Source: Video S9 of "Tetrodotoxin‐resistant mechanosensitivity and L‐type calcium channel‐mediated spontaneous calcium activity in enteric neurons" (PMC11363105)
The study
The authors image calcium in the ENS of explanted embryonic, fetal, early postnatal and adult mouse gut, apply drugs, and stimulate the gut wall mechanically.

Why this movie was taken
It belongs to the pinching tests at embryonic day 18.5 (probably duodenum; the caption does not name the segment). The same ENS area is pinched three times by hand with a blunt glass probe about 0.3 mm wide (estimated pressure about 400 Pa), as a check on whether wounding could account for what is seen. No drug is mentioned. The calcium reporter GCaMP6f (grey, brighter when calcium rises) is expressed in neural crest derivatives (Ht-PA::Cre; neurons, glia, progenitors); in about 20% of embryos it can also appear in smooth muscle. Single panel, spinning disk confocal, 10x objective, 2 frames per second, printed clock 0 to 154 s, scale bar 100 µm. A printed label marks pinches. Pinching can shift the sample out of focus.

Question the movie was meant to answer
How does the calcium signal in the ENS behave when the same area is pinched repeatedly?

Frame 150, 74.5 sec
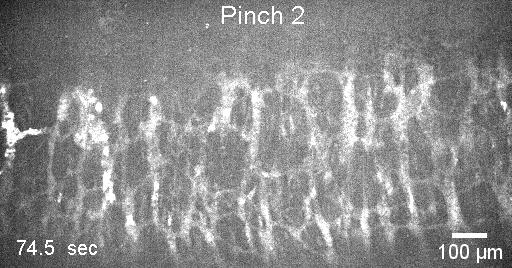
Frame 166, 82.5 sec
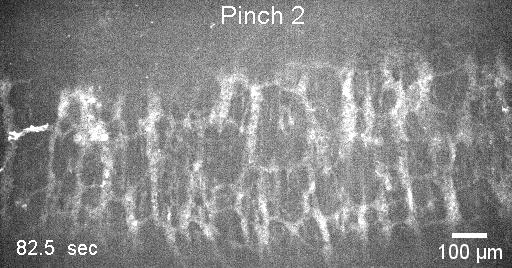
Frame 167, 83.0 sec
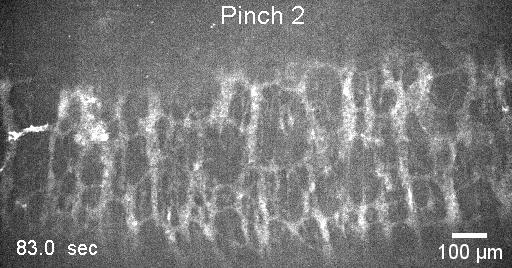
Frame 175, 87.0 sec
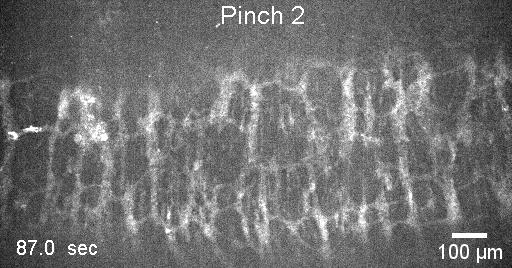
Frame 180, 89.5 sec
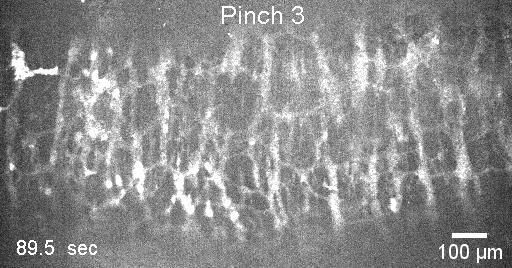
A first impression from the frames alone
Some strands hold calcium longer than neighbouring cell clusters, while other links clear first. Seen: after pinch 2 the end strand is still very bright at 82.5 to 87.0 s, when its ganglion has nearly dimmed. After pinch 3 it remains visible at 105.5 to 113.0 s. The oblique strand also outlasts the compact cells beside it, remaining visible at 113 s and almost lost by 123 s. In the same response, linking stretches in the chain dim early, by 92 s. Established knowledge: thin processes have a high surface-to-volume ratio and would normally clear calcium quickly. Inference: slow strands may contain glial processes, or neurites with sustained store release, whereas fast links may be ordinary neurites. This would be a functional difference between anatomically similar strands.

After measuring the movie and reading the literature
Two strands stay calcium-bright longer after a pinch
In one pinched gut from a mouse fetus, calcium in parts of two nerve strands faded several seconds later than in some neighbouring cells, but most thin strands faded as fast as or faster than the clusters beside them, so no slow class of strand is shown.

The first reader saw two strands of the fetal enteric nervous system stay bright after their cell clusters dimmed, and some links dim early, and proposed two functional kinds of strand. The tests that would show this, staining for glia and neurons, store depletion and dye uptake, cannot be run from a movie.

What is seen is narrower. Display gain changes in blocks, the tissue drifts and bright structures clip; after correction, both named strands still fade late. Following pinch 2, ganglion cells at the gut end fall to about a third of their signal by 82.5 s, while the strand's middle is undiminished; the node, however, is undiminished too. Following pinch 3, ganglion cells reach half at 100 s, the node at 105 s and the strand's middle at 112 s; the parts on either side fade with the node. The late element is thus about 35 µm of the strand, not the whole. The oblique strand reaches half at 111 s against 107.5 and 99.5 s for the two compact neighbours that could be measured; two others could not. Pinch 1 gave no response at the end ganglion, and pinch 3 came before the strand had recovered, so repetition is weak.

The early dimming of links fails in two of three chain stretches, which are the slowest structures measured (116.5 and 123 s); the third breaks into blobs while the tissue drifts.

Whether strands are slow as a class needed a better test than my first. That test did not recognise the end strand as thin, so its negative result did not count. Repeated with width cuts up to one that does capture it, and comparing elongated pieces with thick tissue alongside, it finds 1 of 5 pieces slower by two seconds or more in this movie, 3 of 9 in Video S8, 1 of 12 in TTX and 7 of 33 in nicardipine: 12 of 59 in all, against 27 of 59 faster. Thin pieces thus tend to clear as fast as or faster than neighbours, as high surface-to-volume ratio would predict, with exceptions in every recording.

I conclude that a few pieces of process recover late within a broad, patchy spread. Glia are possible, given slow glial signals in adult colon (PMC4639702), but untested. Clipping could exaggerate the delay. The source paper shows traces and still frames without separating strands from cells (Figures 4 and 5) and does not discuss it. The remaining novelty is one segment in one gut.

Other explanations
(1) Slow pieces are glia or progenitors (about 15%). For: the reporter labels all crest derivatives; slow or long glial transients and glia along connectives are described (PMC4639702; PMC3801083). Against: no marker; no split into two decay classes was tested for or shown; most thin pieces are not slower.
(2) Focus, drift, clipping or gain artefact as the main cause (about 15%). For: clipping lengthens the apparent plateau of the brightest items (clipped pixels 11 s, unclipped 7 s), and the end strand and oblique bulb are clipped; the 'links first' part falls in a period of drift. Against: order survives normalisation; focus metric 12.8-13.2 after 93.5 s; at 93.5 s node and strand middle start at similar brightness (224 and 221) yet fade 7 s apart.
(3) Local damage with sustained calcium (about 5%). Against: return close to baseline by 123 s. Not excluded without dye.
(4) Prolonged store release in neurites: untested. 2-APB does not abolish the pinch rise (paper text), which does not address decay in single strands.

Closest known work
Nearest: PMC4639702 (opened at passages). Wnt1-GCaMP3 adult mouse colon, neurons and glia together; long-duration transients ascribed to neuronal bursts or slower glial signals. Same: mixed durations under a pan-crest reporter. Different: adult, spontaneous activity, no strand-versus-soma comparison in the passages read. What is left as new: only that in one fetal gut a 35 µm strand segment outlasted the ganglion it joins after a pinch.
PMC11363105 (source, opened): same movie, transient rise and slow decay, no strand comparison.
PMC3801083 (opened at passages): glia along connectives, optical separation difficult, one glial cell with a slow fall; different stimuli.
PMC8843750 (opened at passages): nothing relevant on duration.
PMC5816811, PMC12708518, PMC10564127: seen as search results only.

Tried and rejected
The pixel-wise thin/thick comparison of a check is withdrawn as evidence because it could not class the known slow strand as thin. Its orientation comparison did pick up S9 (9.5 s along the gut, 6.5 s across) and found no difference in S8 (7/7), TTX (10/10) or nicardipine (7/7). Narrower width cuts in a check also miss the end strand in S9; they give the same direction in S9 and TTX (more pieces faster than slower), and a tie or mixed result in nicardipine and at r=2 in S8 (1 slower, 0 faster of 6). Single-exponential fits failed for several chain pieces. Brightness as the sole cause: rank correlation with half time only 0.04-0.14, though clipped pixels read longer. A calcium front moving along the end strand at 74-78 s overlaps with tissue shift and was not pursued. A bright spot at the node does not decay (213 at frame 210, 190 at frame 234). GdCl3 and 2-APB panels, S11 and the adult movies were not measured.

